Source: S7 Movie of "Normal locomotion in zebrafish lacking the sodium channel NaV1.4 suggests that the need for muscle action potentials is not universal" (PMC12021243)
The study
The authors ask whether zebrafish muscle needs voltage-gated sodium channels, and the action potentials they generate, in order to contract. They use fish lacking both NaV1.4 genes, the sodium channel blocker tetrodotoxin (TTX), recordings and simulations.

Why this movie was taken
It is the condition without TTX, to be compared with a separate movie with TTX. Muscle fibers were dissociated with collagenase from 3-dpf wild-type embryos of a transgenic line expressing the calcium sensor GCaMP7a under the fast-fiber mylz2 promoter. They lie in a droplet of Tyrode's solution on a coverslip. During imaging, Tyrode's solution containing 10 µM acetylcholine (5 µL into about 100 µL) is gently applied; when and from which side is not marked in the frames shown. Single-panel widefield view; GCaMP intensity is shown in the ImageJ "fire" colours (dark blue low, through purple and red, to yellow/white high). Frame interval and scale are not given for the movie.

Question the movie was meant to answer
Does fluorescence in the isolated fibers change when acetylcholine is applied and, if so, where and when in the field?

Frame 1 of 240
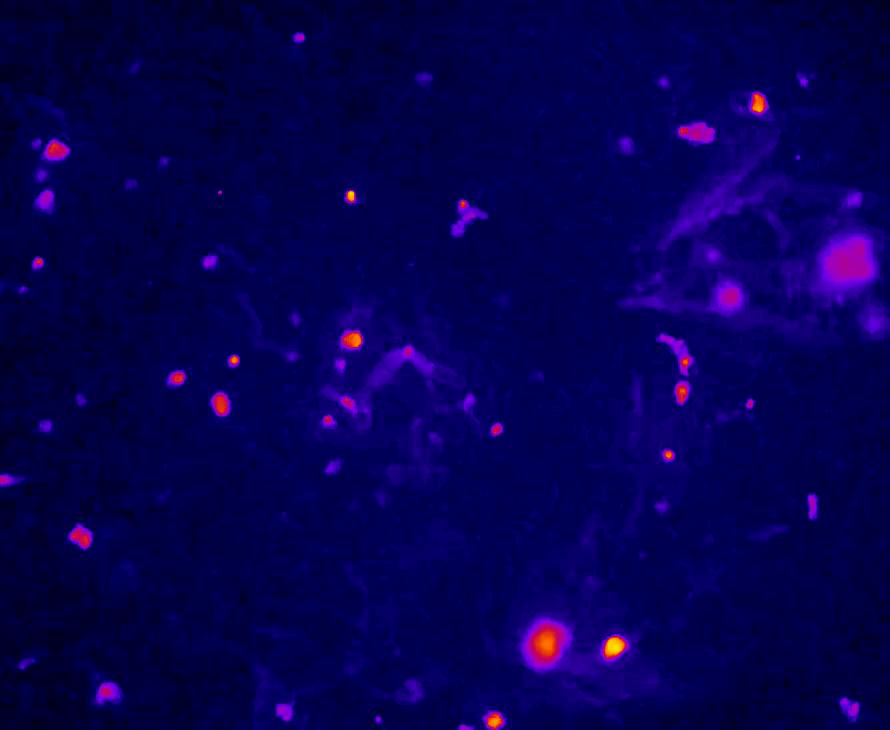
These are fast skeletal muscle fibers from 3-dpf zebrafish, freed from their motor neurons by collagenase, so acetylcholine from the bath must stand in for the nerve. In intact muscle, acetylcholine opens nicotinic receptors and the inflow of cations depolarizes the membrane. NaV1.4 can turn that into an action potential that spreads along the fiber. Voltage sensors (Cav1.1) in the T-tubules then open ryanodine receptors, and the sarcoplasmic reticulum releases the calcium that drives contraction. GCaMP7a reports that calcium step, not voltage. With no TTX here, sodium channels are available, so this movie sets the reference response but cannot by itself show whether they are needed.

The elongated fibers now appear to be at rest with low cytosolic calcium: they are faint, slender strands, some crossing or bundled, barely above background, and they keep an extended shape. The compact, rounded bodies scattered among them are already bright. They are probably fibers or fragments damaged during dissociation, calcium-loaded and hypercontracted, although dense sensor or autofluorescent debris could look the same. Such bodies may have little capacity left to respond, so the dim, extended fibers are the ones to watch. One frame cannot establish a stable baseline, and nothing here shows whether acetylcholine has arrived.

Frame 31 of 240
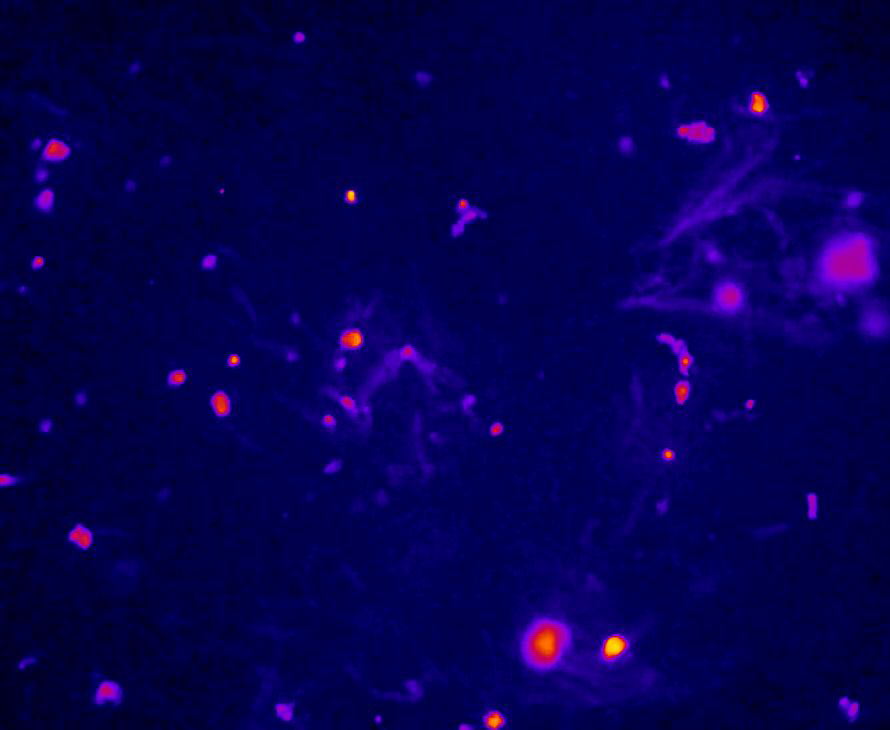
The fibers remain at rest, with no sustained or spreading calcium rise over these 31 frames. The extended strands stay barely above background and none visibly shortens, so their sarcoplasmic reticulum is probably holding its calcium, as expected if acetylcholine has not yet reached receptors here in an effective dose. A failure to respond would look the same so far.

Some of the faintest strands, such as those beside the central cluster, change slightly in position or sharpness, while neighbouring compact bodies stay put. With no accompanying GCaMP7a rise, this is more likely loosely attached fibers swaying in the fluid or passing through focus than contraction.

The compact bodies hold a steady, high signal, which fits permanently calcium-loaded, damaged fibers or debris rather than cells firing repeatedly. The interval now supplies the short, stable baseline that the first frame could not, against which a later rise can be judged.

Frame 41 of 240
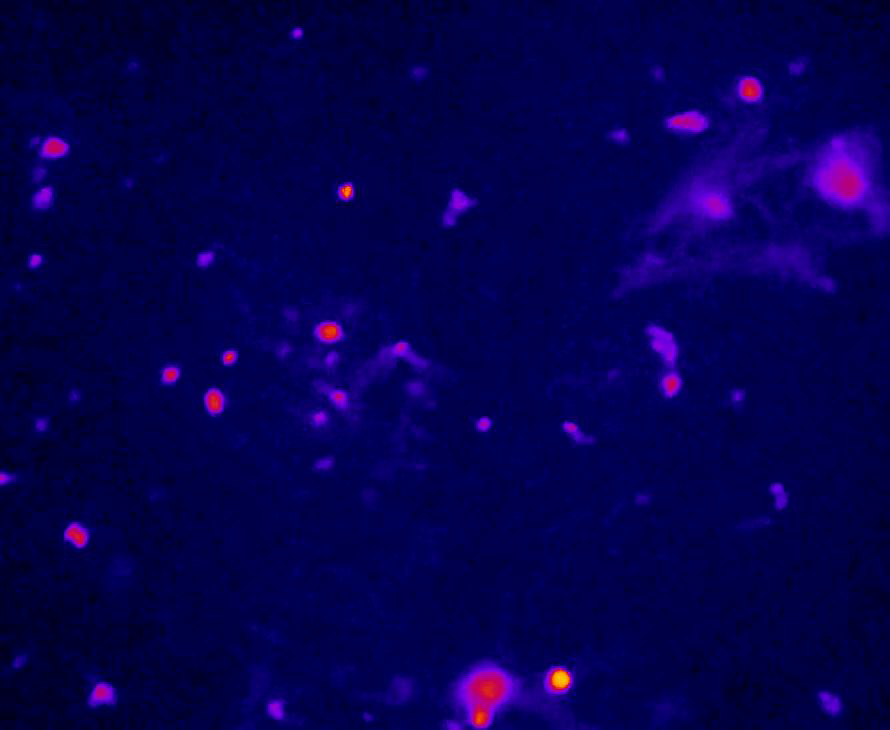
The fibers are being pushed by moving fluid, probably the start of the acetylcholine application, but they show no clear calcium response yet. After holding still through frame 35, the whole preparation blurs from 36 and then shifts. Loose material moves most: the two large bodies in the tangled fiber mass are carried together while its lower strand lags, and the bright pair near the lower edge is swept sideways. Compact bodies on the opposite side barely move, so they are probably better attached.

Contraction should shorten individual fibers along their own axes, usually with a GCaMP7a rise. Here, calcium-loaded bodies and strands move alike, the extended fibers stay dim, and several faint ones disappear, probably carried off or out of focus. The dimming of many compact bodies, with partial recovery, tracks the blur and need not mean calcium loss.

If this is the application, acetylcholine may still be mixing, so the fibers it reaches first could respond before others.

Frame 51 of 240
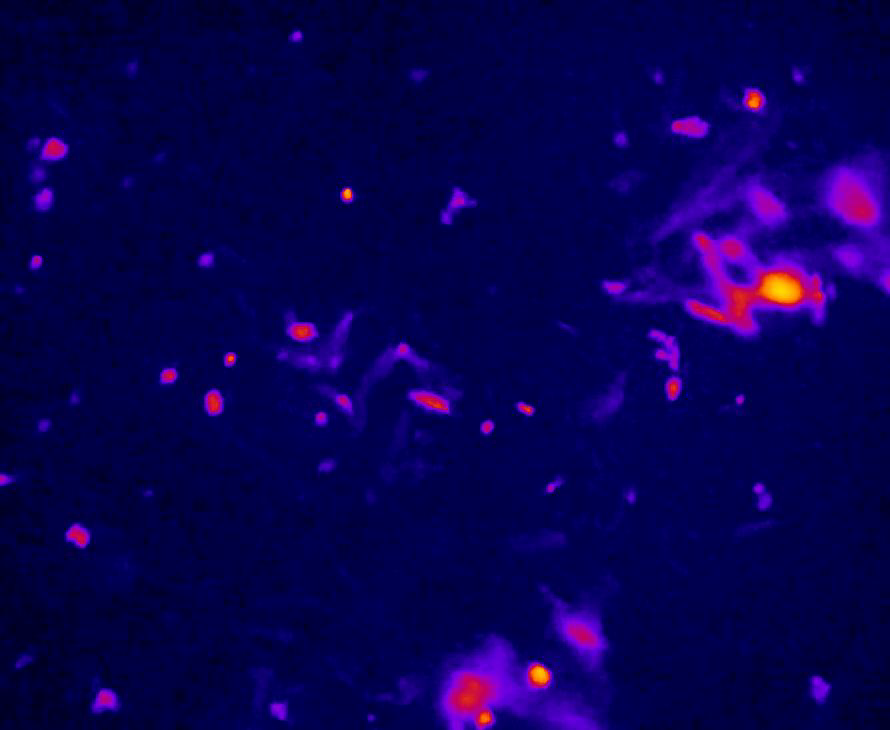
Calcium is now rising in some of the fibers, the first probable response to acetylcholine. In the tangled mass, the lower strand, dim at frame 41, develops one local GCaMP7a rise by frame 43 and a second by 44. Both intensify steeply through 48, joining into a branched group of bright fibers that remains high at 51. Nearby compact bodies change far less, so refocusing alone is unlikely to explain it, although the fibers also move and sharpen.

Weaker signals appear later in the central cluster: a fiber beside the arched strand brightens by 49 and clearly by 51, when neighbouring strands also emerge. The most distant bodies stay nearly constant. This order suggests acetylcholine reaching fibers at different times, though their sensitivity may also differ. Near the lower edge, a newly visible body could be responding or have drifted in.

Nicotinic depolarization probably triggers calcium release through Cav1.1 and ryanodine receptors; the sodium channels' contribution cannot be judged here. The bright fibers bunch locally, possibly contracting, but flow obscures any shortening.

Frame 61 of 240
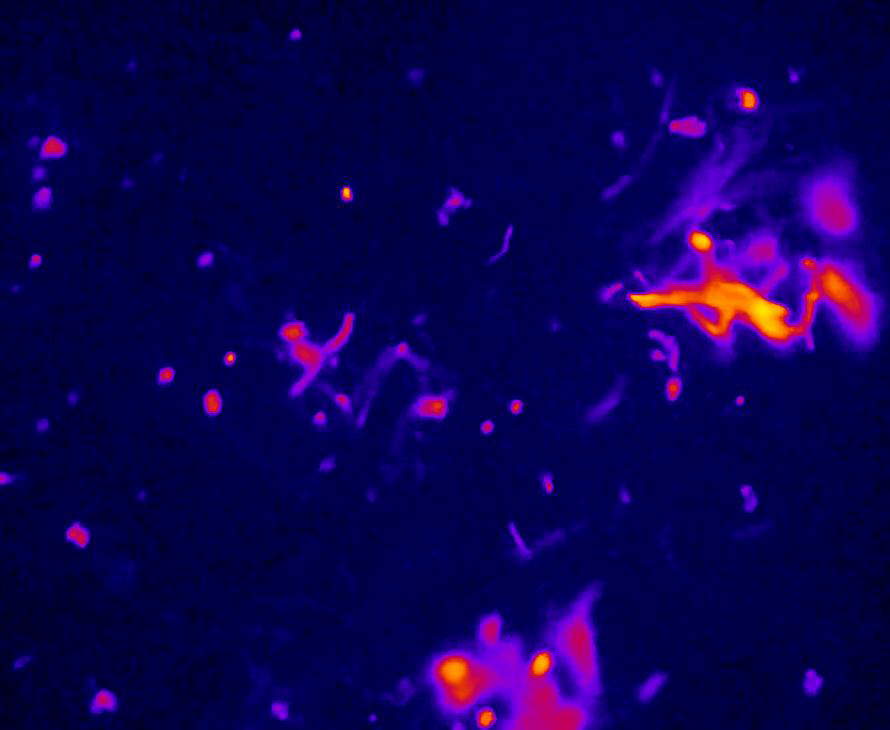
Calcium release is recruiting more fibers, and those that responded first stay high. In the tangled mass, the tip of the upright fiber brightens by frame 53, a strand pointing toward the central cluster lights up along its length from 54, and a curved fiber on the opposite side follows almost at once, by 55. A thick fiber beside it also brightens while drifting into view. The GCaMP7a rise in the mass does not decay by 61, which suggests continuing depolarization by acetylcholine or repeated release, though slow sensor kinetics could smooth separate transients.

In the central cluster, the fibers beside the compact body rise strongly from 53 and now cross as bright strands, while the arched strand stays dim. Isolated thin fibers become visible later, and the lower-edge mass brightens too, with some drift. Steady compact bodies on the far side argue against a global imaging change.

This supports staggered acetylcholine arrival, with fiber-to-fiber differences in sensitivity. The strand pointing toward the central cluster keeps its length after lighting up, so calcium release is clearer here than contraction.

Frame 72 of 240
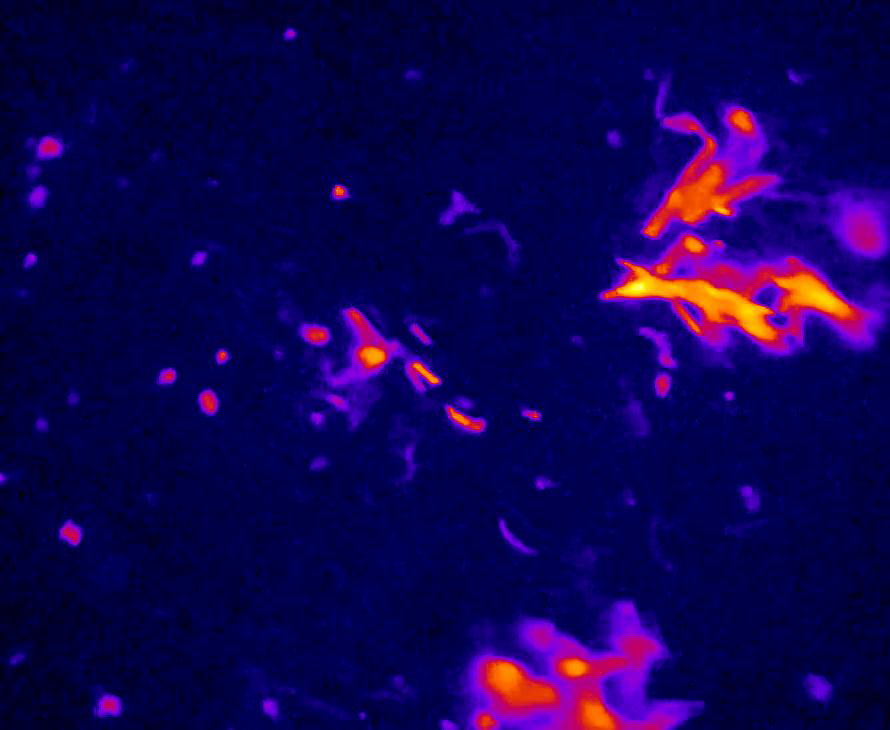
Calcium release now spreads to a group of fibers that had stayed quiet: the upper bundle of the tangled mass. It is dim at frame 61, starts to brighten at its base near the upright fiber by 63, and by 67 to 70 its separate fibers are resolved and bright; at 72 GCaMP7a is high along several of them. The fibers that responded earlier remain high, so the late onset here is more likely delayed acetylcholine access or lower sensitivity than a general brightening, although sharper focus contributes.

In the central cluster, a fiber along the limb of the arched strand lights up at about 70 and strengthens by 72, so at least part of that dim region can respond. Distant compact bodies stay nearly constant.

Flow jolts the preparation at 65 and again at 72, carrying the central and lower-edge clusters sideways together. The upper bundle's bunching could therefore be contraction, but drag could produce it too. The sustained signal still fits continued nicotinic drive or calcium overload.

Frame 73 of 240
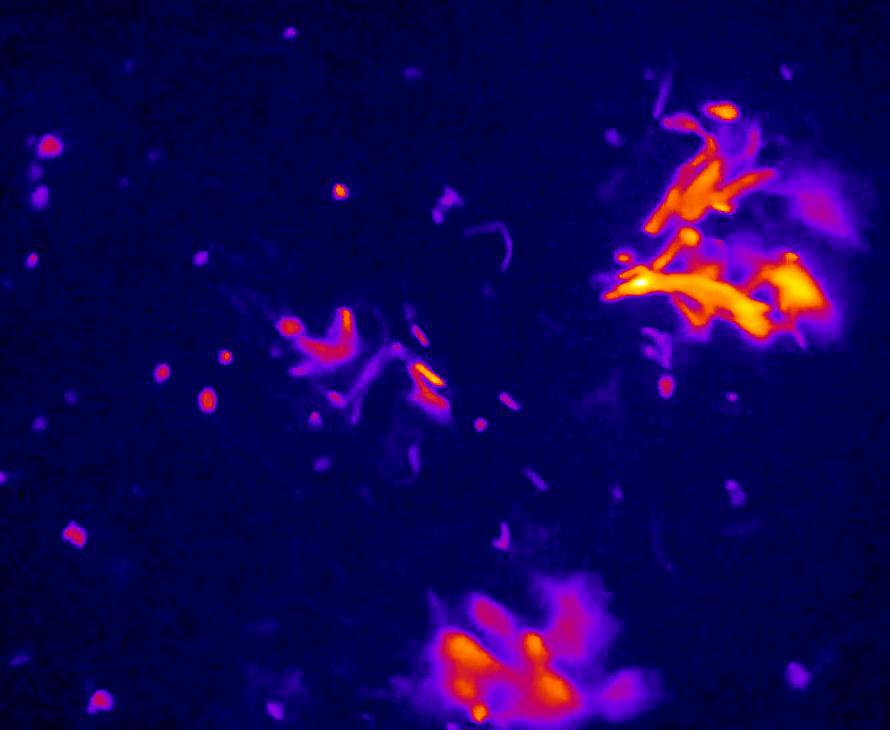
The fibers are being carried by another surge of fluid, and their calcium state hardly changes in this single-frame step. The lower-edge mass, the hazy body beside the tangled mass and loose parts of the central cluster all move in nearly the same direction, while distant compact bodies shift little. The lower strand of the tangled mass bunches as its far end moves inward and its opposite end stays put. That resembles shortening, but the end travels with unattached material, so drag on a tethered fiber explains it at least as well as contraction.

GCaMP7a stays high in the fibers already recruited, including the short one along the arched strand's limb, so their calcium load survives the jolt. The bright fiber now beside it probably drifted in from just beyond rather than newly responding. The central compact body looks dimmer and the arched strand clearer, more likely from displacement and refocusing than from calcium clearance or release.

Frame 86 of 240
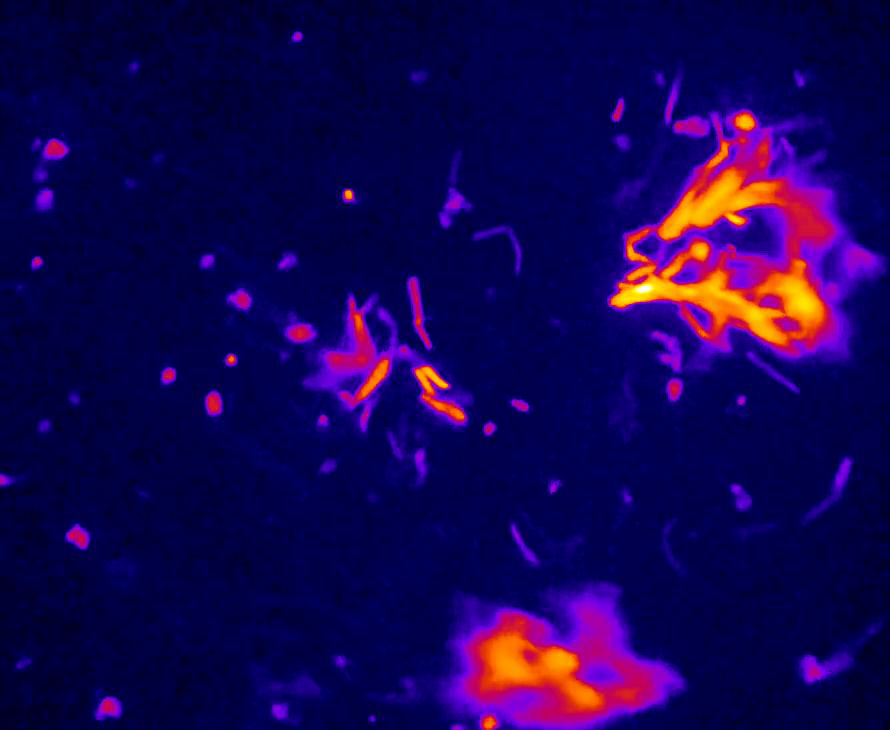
Calcium release is now reaching fibers in the central cluster that had stayed dim, and isolated fibers begin to respond on both sides of the field. The limb of the arched strand facing the compact body is brighter by about frame 75 and climbs steadily through 86, so the strand was a late responder rather than unresponsive. A slender fiber just beyond the arch, mostly faint at 73, gains GCaMP7a signal along its length by 79. On the far side, a small body beside the central cluster, almost invisible until 77, rises steeply from 79 to 85. Below the tangled mass, a fiber trailing from a compact body near the corner brightens from about 75, and a long curved fiber above it appears at 81 and strengthens through 86. None clearly shortens. These rises continue while the field is fairly still, between jolts at about 72–76 and from 86, and distant compact bodies change little, which favors calcium entry or release over refocusing alone.

In the tangled mass, the earlier responders remain high and the hazy outer arc brightens and sharpens, probably through both recruitment and focus. A fiber between the two bundles appears and curls into a loop; contraction or flow could cause that.

The staggered spread still fits gradual acetylcholine access, with differing sensitivity possible.

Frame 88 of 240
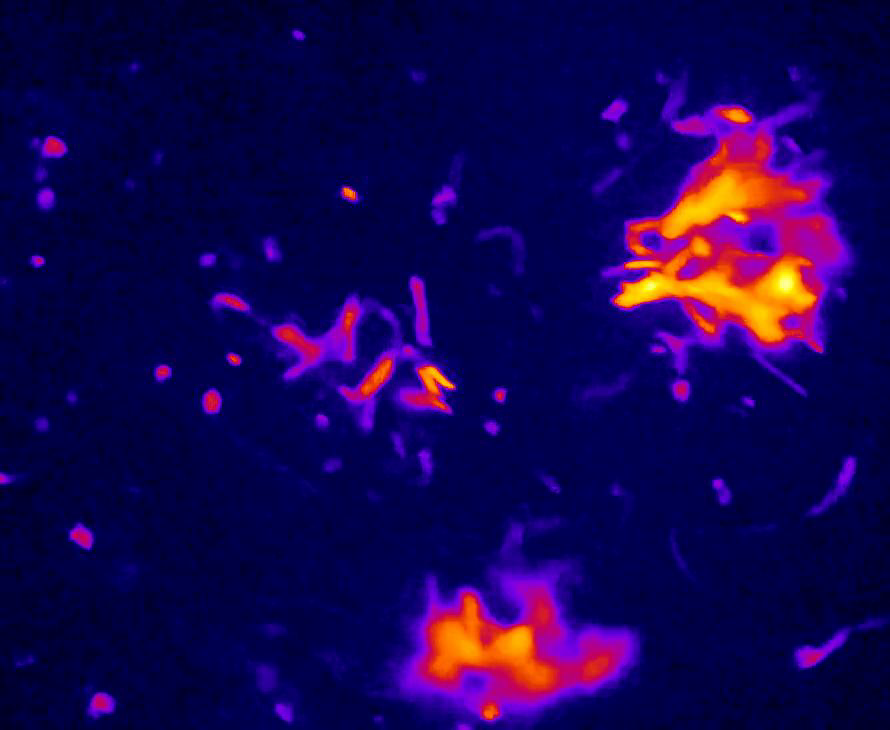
A new surge of fluid is rearranging the fibers, mostly in the last single-frame step, without a clear new wave of calcium release. The lower-edge mass is swept sideways, the outer arc of the tangled mass folds inward, and the lower fiber of the bright central group swings the same way. This shared direction points to drag on tethered or loose fibers rather than each contracting along its own axis.

GCaMP7a stays high in the fibers already recruited. The outer end of the lower strand becomes brighter as the mass compacts, but overlapping fibers add their light in widefield, so this need not be a larger calcium rise. The hazy part of the central cluster opens into separate fibers, probably through displacement and refocusing.

Two bodies beside that cluster now look elongated, so I was too quick to treat compact shape as hypercontraction; some may be fibers previously seen nearly end-on.

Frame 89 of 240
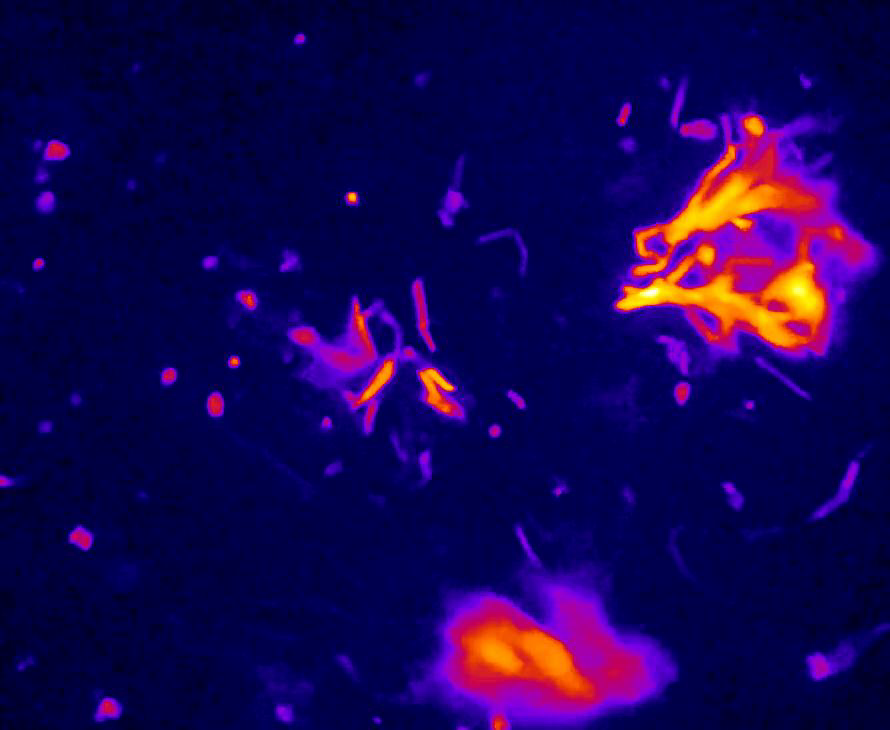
The fluid surge continues and now pulls the tangled mass open again, while GCaMP7a shows no clear new recruitment. The outer side of the mass, folded inward a frame ago, swings outward and the fibers spread apart. They do so with calcium still high, so the earlier compaction was probably drag on tethered fibers rather than a contraction that has relaxed. The lower-edge mass and loose central fibers are carried the same way, whereas distant bodies shift only slightly.

The separate bright fibers now visible along the upper bundle were probably already calcium-loaded and have come into focus. The lower-edge mass blurs, so its softer signal need not mean calcium reuptake. One elongated body beside the central cluster becomes compact as it moves, while another near the bright pair becomes rod-shaped. Such abrupt, opposite changes fit tumbling fibers and strengthen the view that compact outlines alone do not identify hypercontraction.

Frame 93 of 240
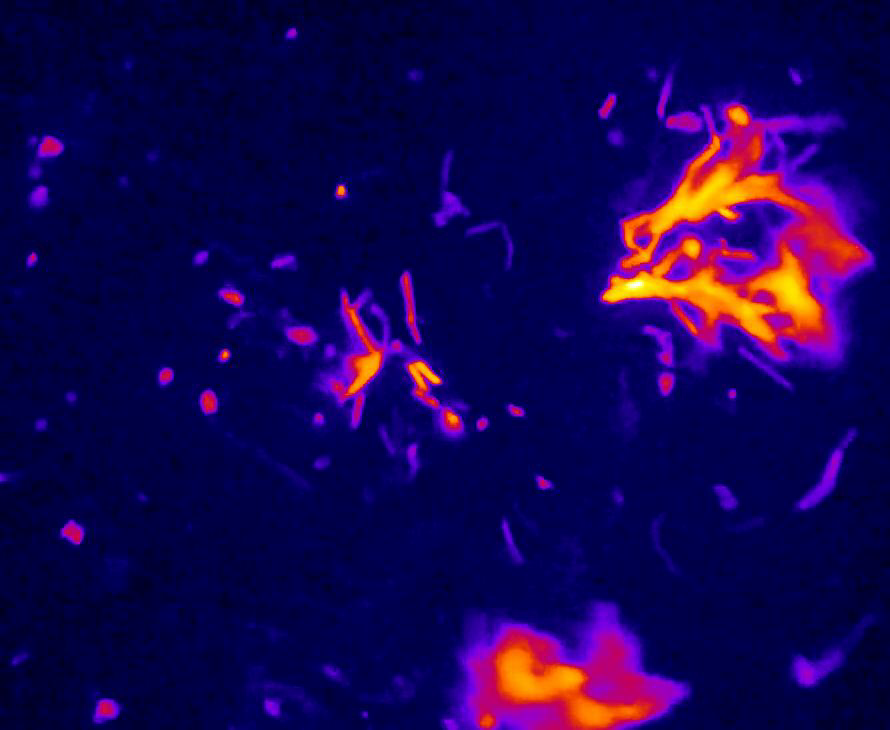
The fibers hold their calcium load while fluid keeps moving them, and I see no clear new recruitment. In the central cluster, a bright body beneath the forked pair swings outward by frame 90, back toward the pair at 91 and out again by 92, trailing a kinked strand that probably tethers it. GCaMP7a stays high through these reversals, so the swings probably reflect flow rather than separate cycles of calcium release and reuptake, though a twitch too brief for the sensor to resolve is possible.

The hazy fibers on the cluster's other side fold against the bright fiber at 90 and merge with it by 92; overlap and refocusing can explain that apparent gain. The outer arc of the tangled mass looks stronger from 90, also in step with displacement, so it is weak evidence for a new response. The small body near the forked pair rounds up, then lengthens again without a clear lasting signal change, which further supports tumbling.

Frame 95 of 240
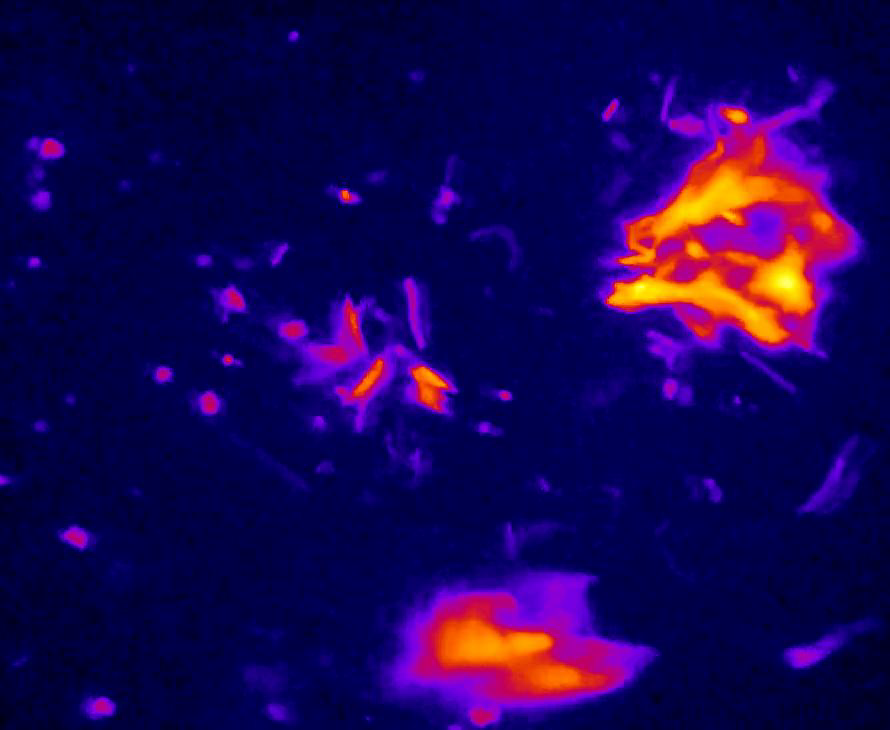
The fibers keep their calcium load through another fluid surge, and one isolated fiber on the far side begins to respond. Beside a small compact body beyond the central cluster, a short fiber that was barely above background at frame 93 becomes visible at 94 and brighter at 95. The blur at 95 should spread and weaken its light, so its gain is probably a calcium rise, though a fiber tilting into view is possible.

In the central cluster, the tethered bright body swings back against the forked pair by frame 94 and stays there at 95. On the other side, hazy fibers separate from the bright fiber they had merged with, leaving it narrower but still high in GCaMP7a. This supports overlap, rather than extra calcium release, as the source of the earlier apparent gain.

At 95 the outer arc of the tangled mass moves inward while the lower-edge mass is swept the same way, so drag again explains the compaction at least as well as shortening. Signal now fills the gap between the mass's two bundles, but many fibers blur or double in this frame, so displaced or out-of-focus fibers are likelier than a sudden response. The simultaneous dimming of distant compact bodies is likewise probably blur, not calcium reuptake.

